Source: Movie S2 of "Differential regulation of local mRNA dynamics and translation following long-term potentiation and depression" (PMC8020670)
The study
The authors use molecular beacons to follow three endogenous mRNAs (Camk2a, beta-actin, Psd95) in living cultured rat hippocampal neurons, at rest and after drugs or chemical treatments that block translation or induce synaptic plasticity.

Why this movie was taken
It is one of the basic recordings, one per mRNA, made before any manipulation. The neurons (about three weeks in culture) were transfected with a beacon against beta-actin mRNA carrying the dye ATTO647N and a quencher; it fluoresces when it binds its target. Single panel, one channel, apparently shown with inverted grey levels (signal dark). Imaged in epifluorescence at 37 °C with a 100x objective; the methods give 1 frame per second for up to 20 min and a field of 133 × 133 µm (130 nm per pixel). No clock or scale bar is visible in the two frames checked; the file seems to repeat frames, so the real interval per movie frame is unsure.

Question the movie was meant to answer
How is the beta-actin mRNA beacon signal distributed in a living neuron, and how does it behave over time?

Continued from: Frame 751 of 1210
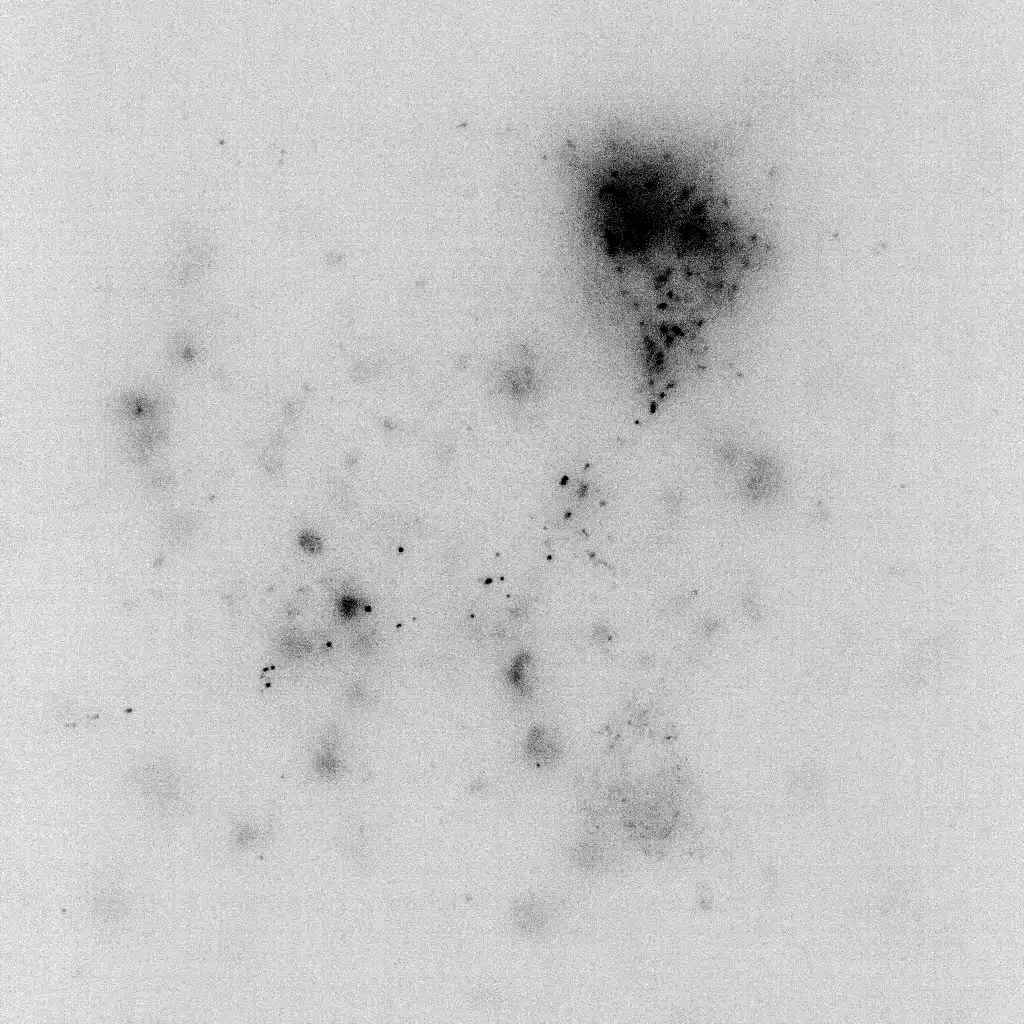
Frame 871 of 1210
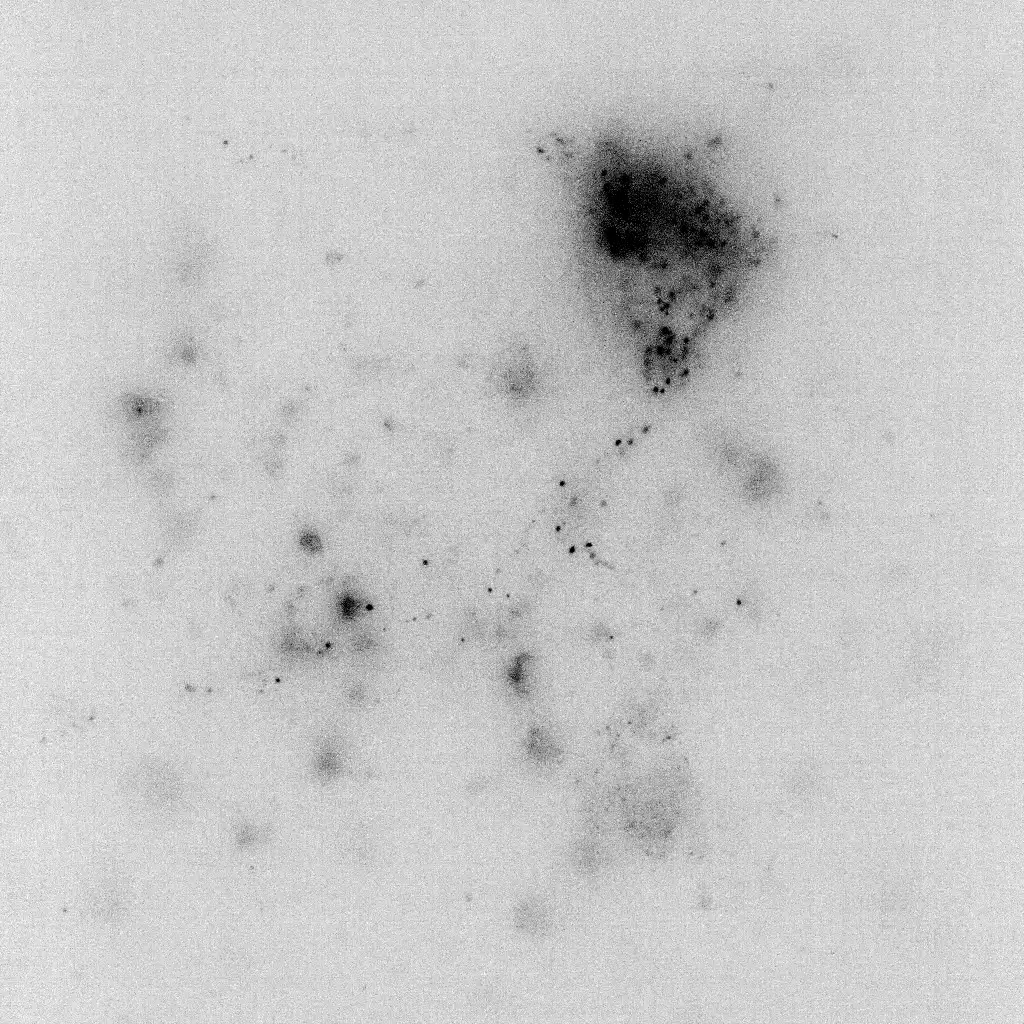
Inward movement is prominent along the near half of the main dendrite, but the soma is also sending granules out to meet it. A bright mid-dendrite granule held early, then moved in steps about 10 µm toward the soma, most of it in the second half of the interval, if I have followed the same granule. Closer in, one that had kept its place for about 50 frames drifted inward by 4 to 5 µm late on, and now sits with two others just beyond the mouth. Those two emerged from the soma within the last 20 frames, so the near stretch is refilling from both ends. The stop-and-go pace fits intermittent engagement of motors. A bright neighbour shifted about 2 µm and returned, as a loose tether would allow. The off-path granule in the branch also drew a few micrometres back toward the main dendrite.

Distally, the pair still holds. The cluster beyond it lasted through most of the interval, then dropped to one bright punctum, so that stop is temporary too. The outermost punctum has left its site.

Several puncta gathered midway at the soma's edge opposite the tapering pole and stayed, possibly entering another neurite. The somatic mass persists.

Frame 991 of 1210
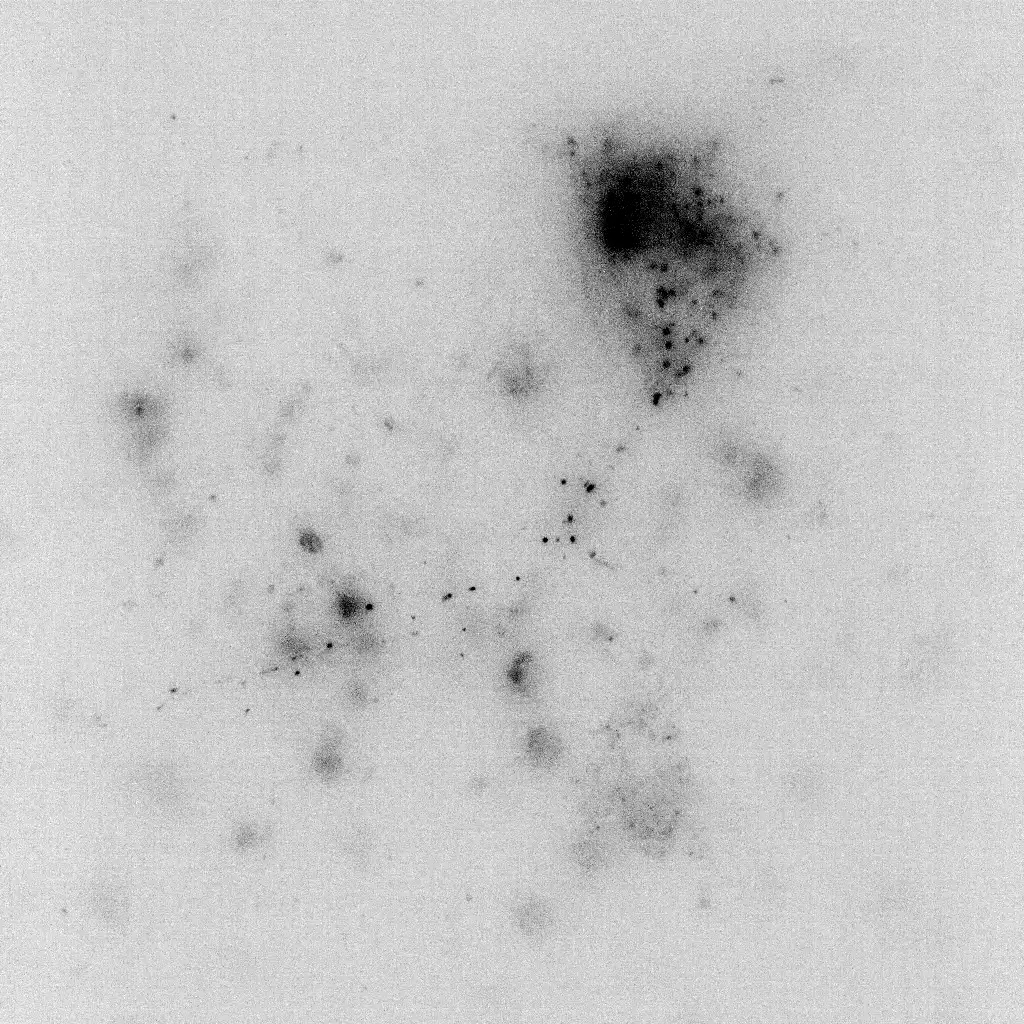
Motors are still moving granules both ways along the main dendrite, with no steady direction. Near the soma, a bright granule held through most of the interval, then seems to have moved inward roughly 7 µm to the dendrite's mouth, where two touching puncta now sit. As it left, puncta coming out of the soma filed past it; one probably ran about 13 µm outward in under 30 frames and settled farther out, so opposing traffic shares the path. Inside the tapering pole, crowded puncta spread into a looser file.

At mid-dendrite, one punctum never moved, while an elongated bright granule ran about 13 µm outward beyond it. The second bright granule now near it came by another route: it returned from the side branch, went briefly inward along the main dendrite, then turned outward. Another granule darted about 9 µm in line with the opposite side branch and came back to its start within about 15 frames, a reversal rather than a loss.

The distal pair still holds, and beyond it puncta refilled the dendrite, then spread farther outward. At the soma's opposite edge the gathered group thinned without visibly advancing, which weakens my suggestion that it was entering a neurite.

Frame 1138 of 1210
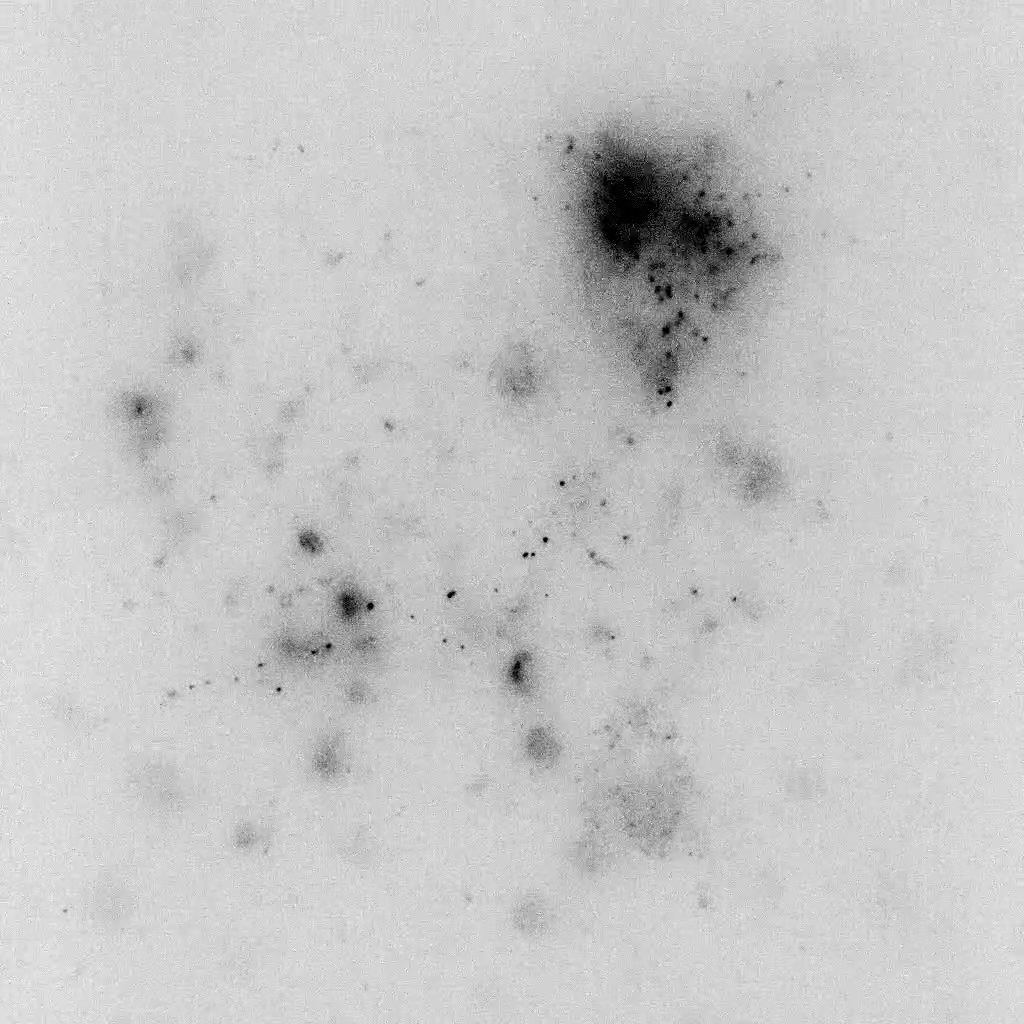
The main dendrite is shifting beta-actin granules outward past one that stays fixed. The scattered bright group in its near-middle stretch first drew into a line, then bunched around a held punctum about halfway to the distal pair. Two then stopped roughly 2 to 3 µm beyond it and stayed through the later frames. Small steps in one direction, about 10 µm at most, favour motors engaging intermittently over free diffusion, though identities could have been swapped in the crowd. Two puncta never moved, and the stretch behind them is now nearly empty, partly because granules also left into branches. One bright granule ran 10 to 13 µm out along the side branch, dimming as it went, probably as the branch leaves focus, and another ran about 8 µm off the opposite flank of the dendrite.

Near the soma the trend was reversed: a granule just outside the dendrite's mouth crept inward and probably rejoined the small group held there, so the near stretch is not being refilled.

A further bright punctum has now appeared near the side-branch cluster, in line with the branch, so traffic there recurs. The distal pair still holds, with a file of smaller puncta now extending roughly 20 µm beyond it. The somatic mass persists, and net export remains unproven.

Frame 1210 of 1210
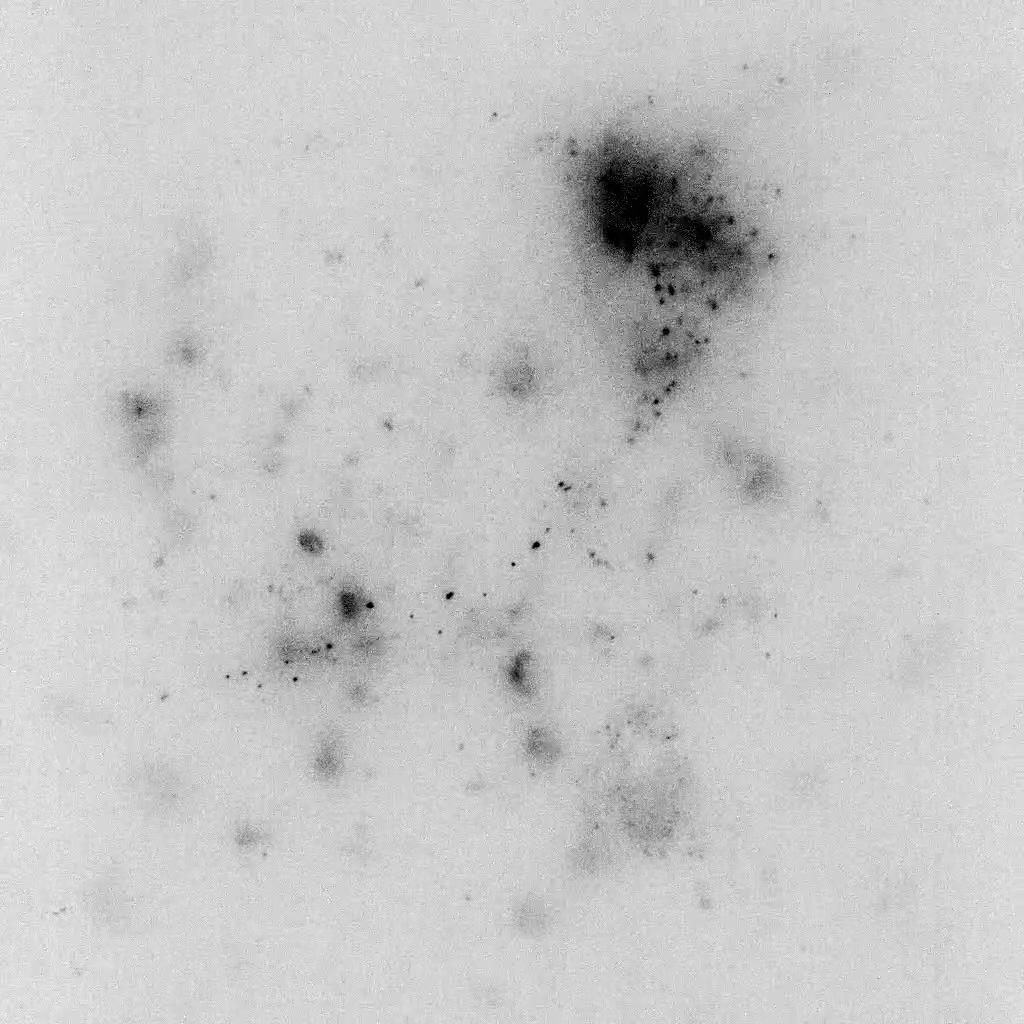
The neuron ends the recording with the same reversible hold-and-release traffic. At the dendrite's mouth, a small group of beta-actin granules held for most of the interval, then loosened at the very end into a line a few micrometres long, so outward release probably resumed there. In the side branch, the punctum that had just appeared near its base ran about 11 µm outward within roughly 30 frames, so branches are supplied as well as the main shaft.

The punctum I called fixed slipped outward about 1 µm early on and then held. Late in the interval the outermost of its two neighbours advanced another 1 to 2 µm, while the other appears to have merged or overlapped with it. New puncta also gathered beside a held granule nearer the soma. The distal pair still holds, but the file beyond it drew back or dimmed at its outer end.

Puncta briefly lined up at the soma's opposite edge, and one finally lay about 10 µm away, which revives the idea of a neurite there.

The somatic mass persisted throughout. Without drugs, granules moved both ways between pauses of varying length; net export, and granule identity versus endolysosomes, remain unresolved.

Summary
Motors probably carry beta-actin mRNA granules along microtubules, with pauses at holds that later release. Times are frame numbers because the real interval is uncertain; without repeats, 1 frame/s would make about 20 min.

At frame 1 the soma holds most of the beacon signal, and puncta extend about 85 µm along the main dendrite. One group hopped 16 µm outward by about frame 45 while neighbours stayed put. Inward movement was already present by 181, and by 331 a granule in a neurite beside the soma had run roughly 15 µm inward. Another ran out along a side branch and back again (about 300–355).

Long runs recur: about 13 µm outward between 466 and 505, and 15 µm between 706 and 736. The dendrite's mouth emptied and refilled by 661. By 871 granules entered the near half from both ends, and around 960 opposing granules passed each other. By 1138 the middle stretch was shifting outward and granules were entering branches.

Several "anchored" puncta eventually moved, including the outermost, gone by 871. Bright puncta in the first 13 µm of dendrite fell from about five to one, while those 60–75 µm out rose from about two to four. That is a modest distal redistribution, not proof of net export from the soma.

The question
Partly answered. The distribution is clear: a dense, puncta-rich soma, with discrete puncta of unequal intensity along the main dendrite, its side branches and other neurites. The behaviour is clear qualitatively: individual puncta move outward or inward, pause for variable periods, restart and sometimes reverse (181, 331, 463, 871, 991). Fixed features elsewhere keep their places, so stage drift cannot explain this. In other work, MS2-labelled beta-actin mRNPs in stimulated neurons ran at about 1 µm/s with equal probability in both directions (PMC10946522), which this two-way pattern resembles.

In the study's GFP-beacon recording, spots and diffuse bodies stay still and almost no moving puncta appear, which supports the moving puncta here being target-dependent, although the dye differs. Speeds in real time, pause lengths, copy number and net flow are not established, and without an endolysosome marker not every punctum can be called mRNA.

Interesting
1. Some places hold granules unusually long. A patch 14–19 µm from the mouth, on one flank of the dendrite, held a bright punctum in about four fifths of the sampled frames, with one long gap (about 475–613). A single punctum stayed there from about 802 to the end, so this is long holding by a few granules rather than many independent returns. It could be a synapse or microtubule junction. Moderate to low confidence. Test: continuous tracking with a synaptic and a microtubule marker, comparing holds with randomised positions.

2. One member of the distal pair drifted only about 1.2 µm in the whole recording, beside a diffuse body and about 4 µm to the side of the main track. The GFP-beacon recording also has static bright spots and diffuse bodies, so trapped beacon or debris is at least as likely as a tethered or translating granule. The persistence is certain; the cause is not. Test: nascent-peptide imaging, lysosome labelling and a non-targeting beacon with the same dye.

3. The dense somatic mass kept a similar area, about 140–160 µm², while the darkest patches within it rearranged. That would fit a beacon-filled nucleus overlain by moving cytoplasmic granules. Low confidence, since its core is clipped in the display and focus could contribute. Test: confocal stacks with nuclear, Golgi and lysosome markers, followed by beta-actin FISH.

